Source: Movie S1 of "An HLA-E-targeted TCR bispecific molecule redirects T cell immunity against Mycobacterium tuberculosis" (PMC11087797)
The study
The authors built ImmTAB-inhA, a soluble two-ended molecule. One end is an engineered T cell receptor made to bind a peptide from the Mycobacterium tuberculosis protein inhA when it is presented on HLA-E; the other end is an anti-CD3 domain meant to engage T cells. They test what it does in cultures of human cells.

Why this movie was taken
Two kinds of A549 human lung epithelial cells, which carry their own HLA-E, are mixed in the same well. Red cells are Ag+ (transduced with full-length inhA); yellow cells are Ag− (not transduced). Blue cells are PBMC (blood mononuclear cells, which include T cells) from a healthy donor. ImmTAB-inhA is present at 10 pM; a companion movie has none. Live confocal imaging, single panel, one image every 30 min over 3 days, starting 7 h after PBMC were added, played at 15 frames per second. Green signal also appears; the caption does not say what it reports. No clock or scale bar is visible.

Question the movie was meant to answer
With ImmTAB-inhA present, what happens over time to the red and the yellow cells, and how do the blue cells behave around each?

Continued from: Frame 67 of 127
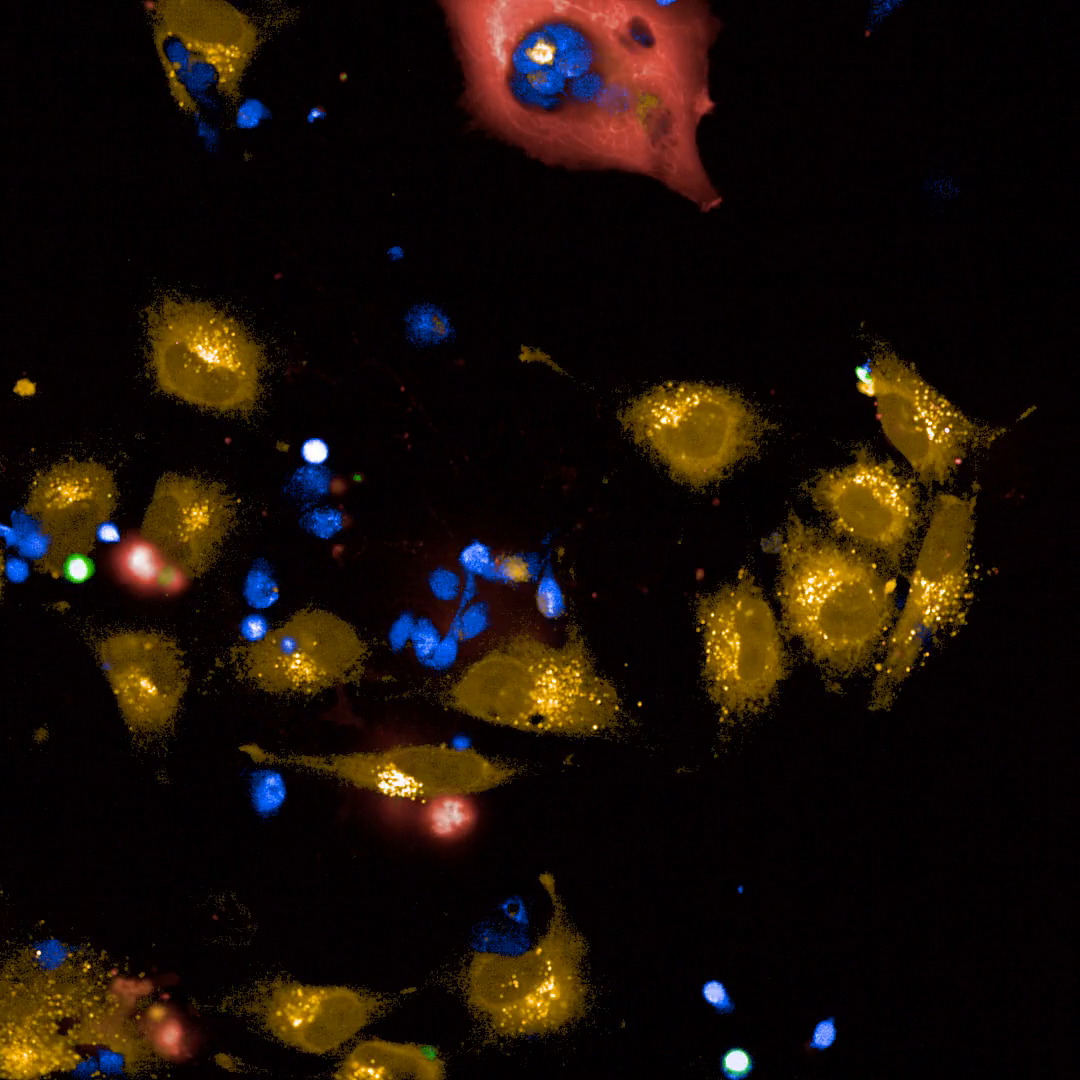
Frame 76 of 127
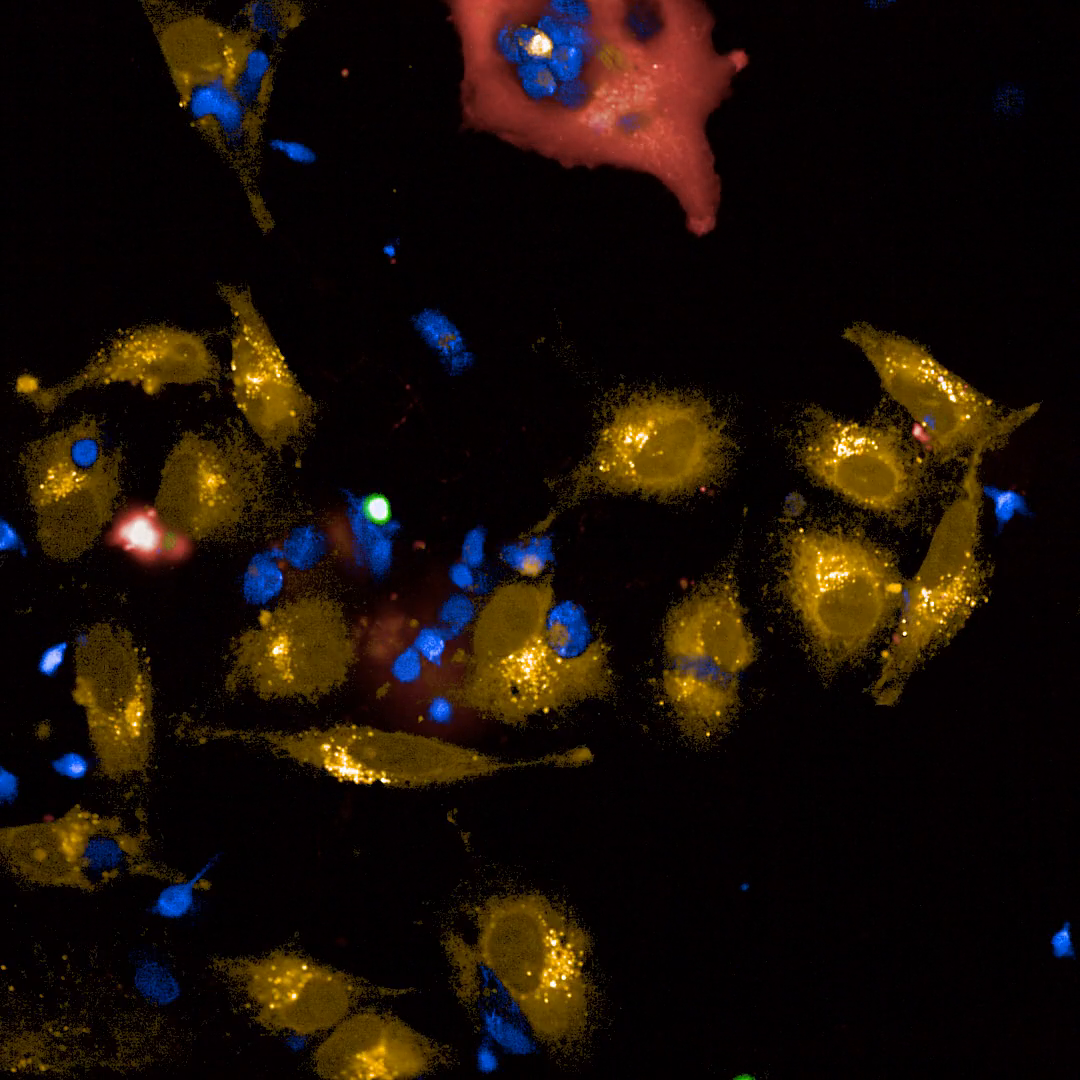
T cells have lost the central Ag+ targets and now look more migratory than clustered, as expected when no antigen gives a stop signal. Between 40 and 44.5 h of co-culture, the PBMC over the large Ag+ cell's former footprint thin out and rearrange, and several elsewhere elongate or trail uropods. The footprint holds hazy Ag+ fragments, speckled with the undefined signal from about 41 to 43 h, so debris may acquire that signal after adhesion fails. A blurred Ag+ lump, probably the second daughter's remnant, drifts in beside them from 41 h.

Ag− cells still tolerate these wandering PBMC. The one bordering the footprint stays spread despite repeated contact. The upper-left one draws in at 41.5 h with a PBMC at its edge and rounds by 42 h, but two daughters are spreading by 43 h, so this was mitosis. The large lower-left Ag− cell fades to a sparse, grainy patch. Its two nuclei had already slid to the field's edge hours earlier, so it has more probably crawled out of view than been injured.

The top Ag+ cell keeps its clump and extends a blunt protrusion, so sustained engagement has still not killed it.

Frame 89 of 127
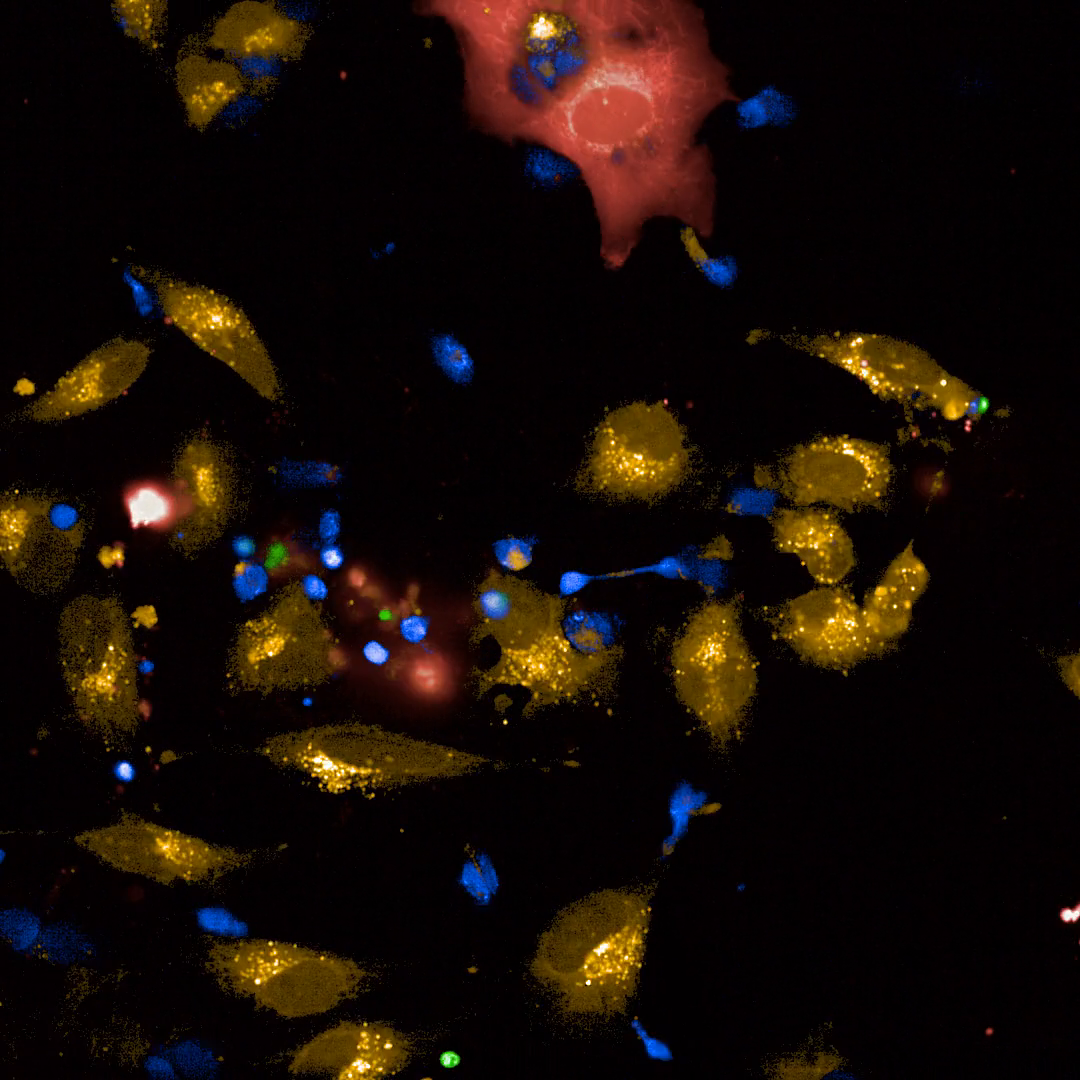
T cells keep hold of the last Ag+ cell in a smaller clump, and the target shows no sign of failing yet. Between 44.5 and 51 h of co-culture, the clump thins from roughly eight PBMC to about four around a bright body carrying Ag− label, while others gather along the cell's right margin and later lie beside its edges. The cell draws out a long tail, then retracts it and stays broadly spread with an intact-looking nucleus. Lower inhA–HLA-E display, T cell exhaustion or better membrane repair could each explain the delay; a smaller clump need not mean weaker engagement, since an Ag+ cell fell earlier under only a few PBMC.

Around the former central footprint, Ag+ material resolves into rounded fragments and never re-spreads, strengthening the case that the central cells died, although remains of the large cell and the second daughter can no longer be told apart. The undefined signal appears on some PBMC and on bodies lacking PBMC label, so it is not specific to dying targets.

Ag− cells keep cycling: a right-hand one is round at 50 h and gives two daughters by 51 h. The one bordering the footprint, however, develops widening edge gaps; local retraction, displacement by unlabelled material or early injury are possible, though it remains attached.

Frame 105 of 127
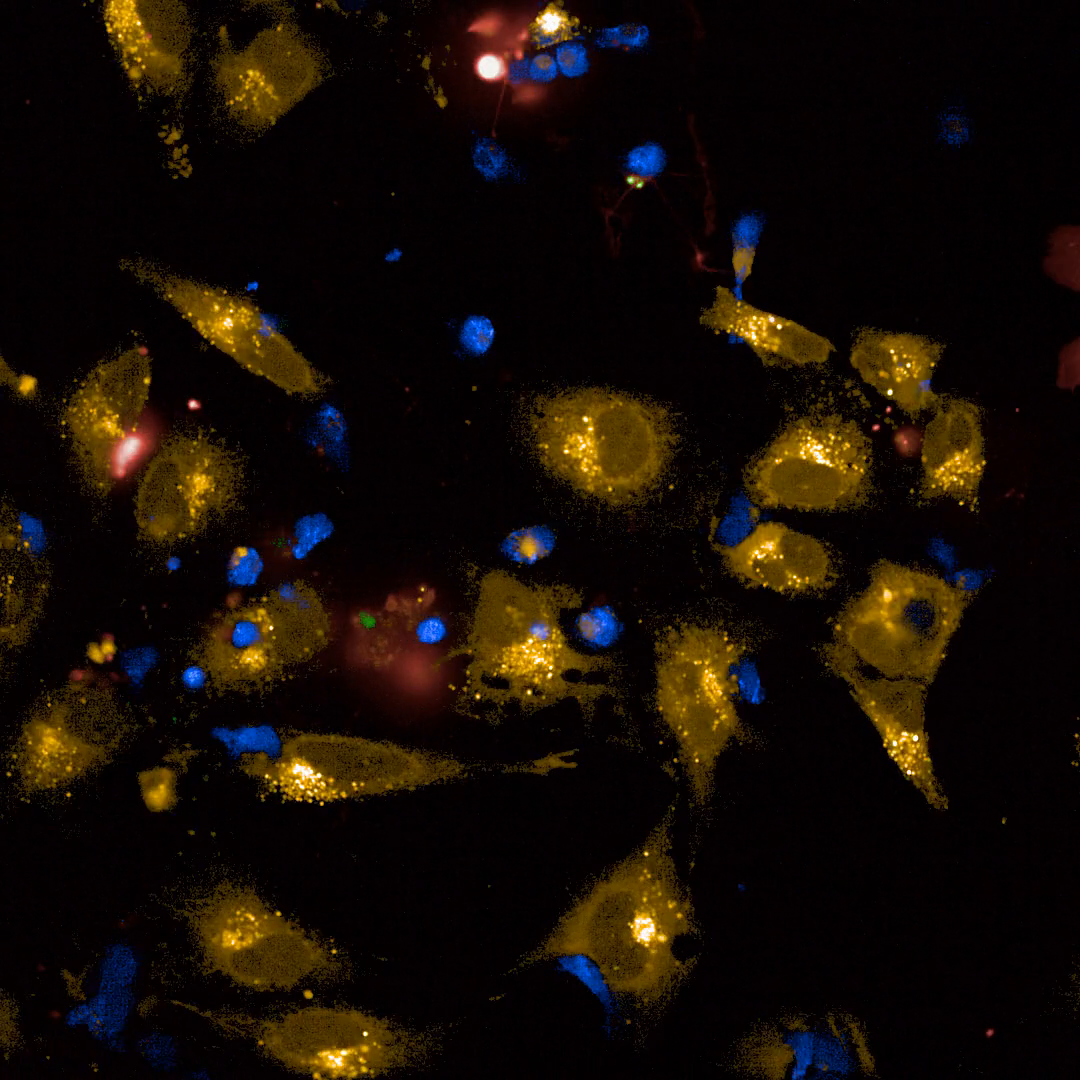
T cells have probably felled the last large Ag+ cell in the original group, and as with the others its hold fails within 30 min. At 55.5 h of co-culture it is still broadly spread, with a clear nucleus, PBMC in its clump and an elongated one at its lower tip. By 56 h the whole spread body is gone, leaving thin retraction fibres and PBMC at its former site. Haze and lumps follow, with a bright rounded body beside the clump by 59 h; nothing has re-spread in 3 h, which makes mitosis unlikely. Sudden failure after more than a day and a half of contact suits cumulative perforin and granzyme injury crossing a threshold. The smaller clump therefore did not mean rescue. A few small bodies of undefined signal appear on its debris only afterwards.

Ag− cells still divide: the elongated right-hand one rounds into two bodies by 56.5 h, and both daughters spread by 57.5 h. The footprint neighbour keeps its edge gaps without collapsing, so progressive injury looks less likely. Ag+ material newly visible at the right edge, without PBMC, may be arriving cells not yet engaged.

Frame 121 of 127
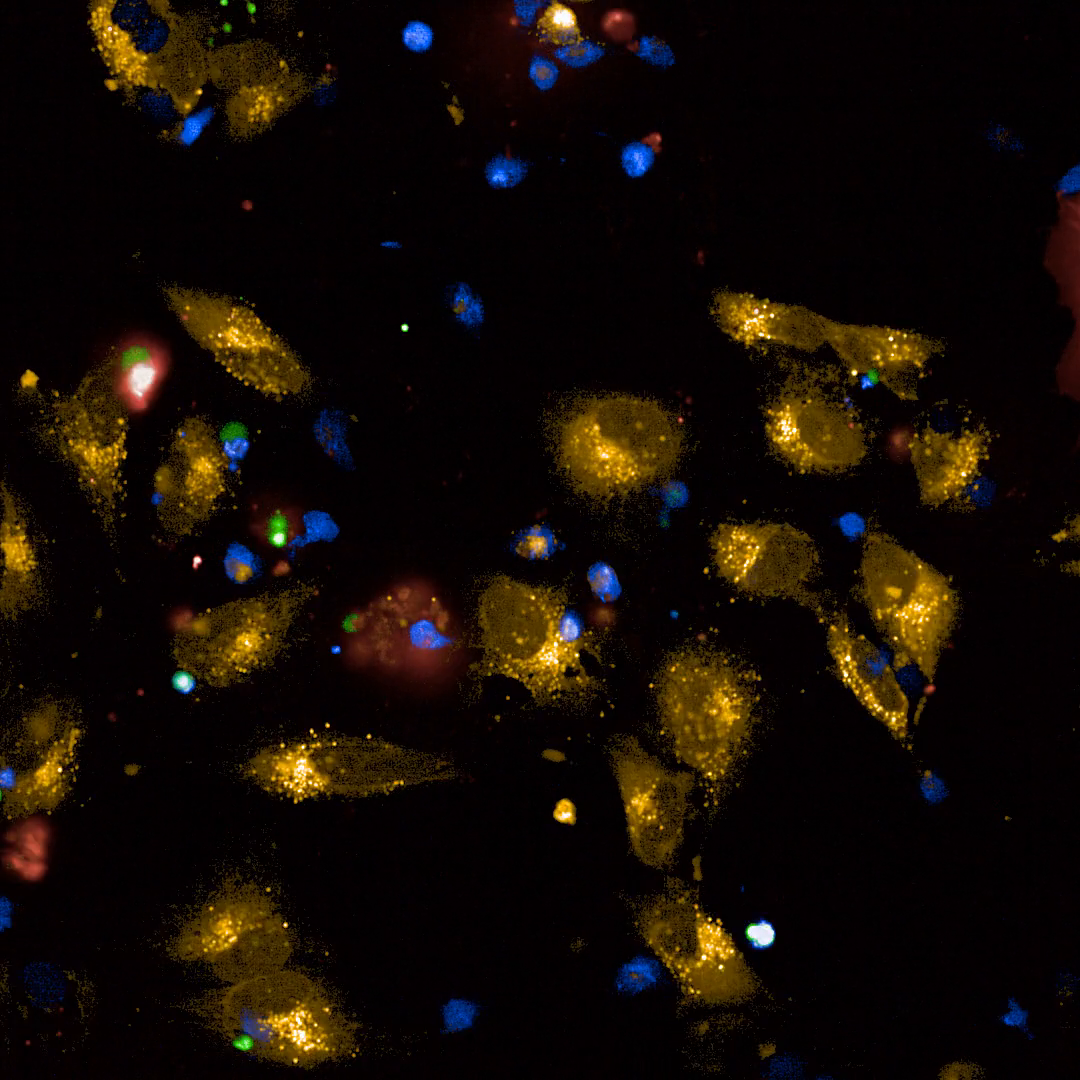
The Ag+ population in the original field is now debris, while Ag− cells stay adherent and keep proliferating, so the damage has remained antigen-restricted. Between 59 and 67 h of co-culture, the top Ag+ cell's remains fade to haze and rounded bodies, its retraction fibres vanish and it never re-spreads, which firms up that kill. The Ag− cell near the bottom, touched by PBMC throughout, draws in by 61.5 h, is round at 62 h and two cells by 62.5 h, both later spread. The footprint neighbour also stays attached.

Some PBMC may be dying. Several compact, rounded ones carry strong undefined signal, but a few such PBMC have been present since the first frame, so this is not a new phase. What has become more common is signal on bodies without PBMC label, including debris beside irregular PBMC and, repeatedly, the compact Ag+ remnant at the left. Activation-induced death or simple culture exhaustion could explain the PBMC if the signal reports death, which remains unproven.

The arriving right-edge Ag+ cell spreads further into view and now has one PBMC at its tip, perhaps a first contact.

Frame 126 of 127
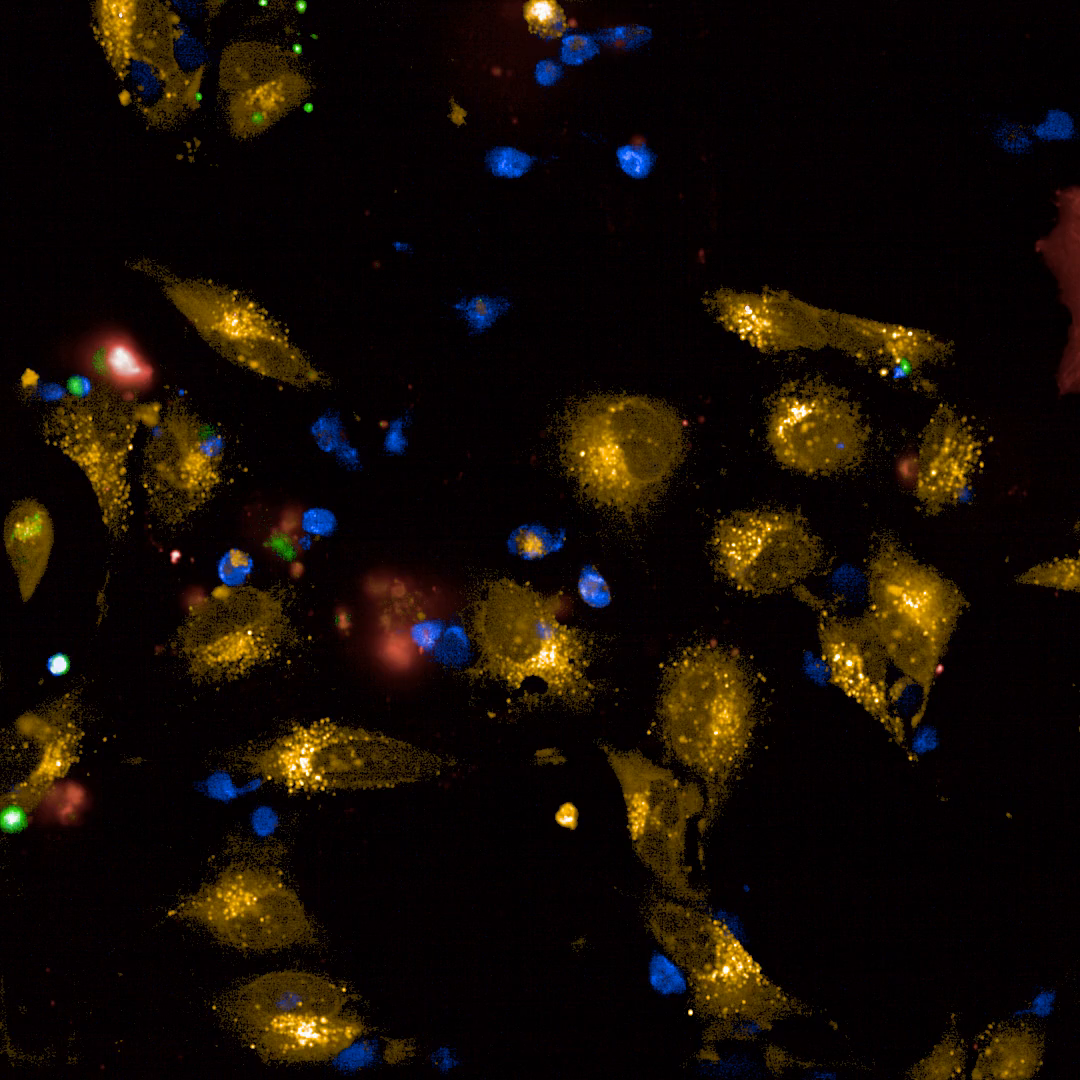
With their original Ag+ targets gone, T cells are probably back to searching. From 67 to 69.5 h of co-culture, PBMC keep moving and changing shape. One crosses the elongated lower-left Ag− cell at 68.5 h and is off it an hour later, leaving it spread, so passing contact still does no visible harm. The PBMC at the tip of the right-edge Ag+ cell is gone within 30 min, so my "first contact" was not lasting engagement, and that cell stays adherent.

The Ag− cell bordering the central footprint narrows its edge gaps, which favours displacement or local retraction over progressive injury. The left-edge Ag− cell is less certain: by 69 h a compact, smooth body occupies its place, and it becomes teardrop-shaped with faint speckles of the undefined signal. Mitosis, retraction or late injury are possible, and no PBMC is visibly attached. Overall, loss remains strongly biased toward Ag+ cells, although attributing it to ImmTAB-inhA needs the no-drug companion movie.

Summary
ImmTAB-inhA is designed to grip inhA peptide on HLA-E with its TCR end and CD3 with the other, turning T cells of most specificities against Ag+ cells. At 7 h of co-culture, PBMC were mostly round and scattered, touching both targets. One Ag+ cell divided around 10–11 h. One daughter collapsed at 16.5 h, and PBMC then built up on the large central Ag+ cell to about ten by 19 h. By 28.5 h, enlarged PBMC, probably activated T cells, massed on two Ag+ cells, shifting and regrouping. The second daughter collapsed at 30.5 h, the large cell at 37 h and the top cell at 56 h. Each failed within one 30 min interval and none re-spread, which fits accumulated perforin and granzyme damage, although neither molecule was imaged. PBMC then dispersed over the vacated sites. Ag− cells tolerated repeated contact and kept dividing. Their number in view rose from about ten to roughly two dozen by 69.5 h, through division and perhaps migration.

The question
The followed Ag+ cells gathered persistent PBMC, then lost adhesion and became debris; Ag− cells received mostly passing contacts, stayed spread and divided. PBMC covered roughly 2% of Ag+ area in the first hours and 11–12% at 19–22 h, but stayed near 1% or less on Ag− cells. Frames 25 and 44 show selective clustering, the intervals ending at frames 25, 49, 61 and 105 the collapses, and 76 and 126 the surviving Ag− cells. In the no-drug companion movie, Ag+ cells stay spread and multiply, growing from about 21% to 32% of the field. PBMC there do not build up on them (below 1% of Ag+ area from 15 h), and few remain by the end. Together these support drug-dependent, antigen-restricted killing. The limits are one field per condition, few Ag+ cells here, more targets in the companion field, and PBMC that were not subtyped. Some Ag+ cells left view or were already dying by 8.5 h, before clustering, and a late-arriving one at the right edge remained intact. One left-edge Ag− cell had an uncertain fate.

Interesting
First, the large Ag+ cells withstood about a day or more of contact, then collapsed within 30 min, while a small daughter fell under only a few PBMC. This suggests additive hits against membrane repair, as shown for cytotoxic T cells on solid-tumour cells (PMC8410835), or a slow build-up of T cell activation. The delay is clear; its cause is uncertain. Calcium, perforation and caspase reporters, with measured inhA–HLA-E levels, would separate these.

Second, PBMC that remained with the drug grew: isolated rounded ones had about 1.5 times their early projected area by 63–70 h, whereas the few left without drug had shrunk to about two thirds. That fits activation and survival signals through CD3, though selective loss of small cells or persistence of monocytes could contribute. CD3, CD14 and CD25 staining would test it. The undefined signal did not accompany the main collapses; it marked a few PBMC from the start and, increasingly, bodies without PBMC label. If it reports death, it lags adhesion loss. I am moderately sure of the timing, not the meaning.

Third, some PBMC carried Ag− label, and the top Ag+ cell's clump surrounded a labelled body (frames 76 and 126). Monocytes may ingest shed material or nibble living cells, and might organise T cell clusters. The overlap is visible, but uptake is a guess. CD14 labelling, z-stacks and monocyte depletion would test it.

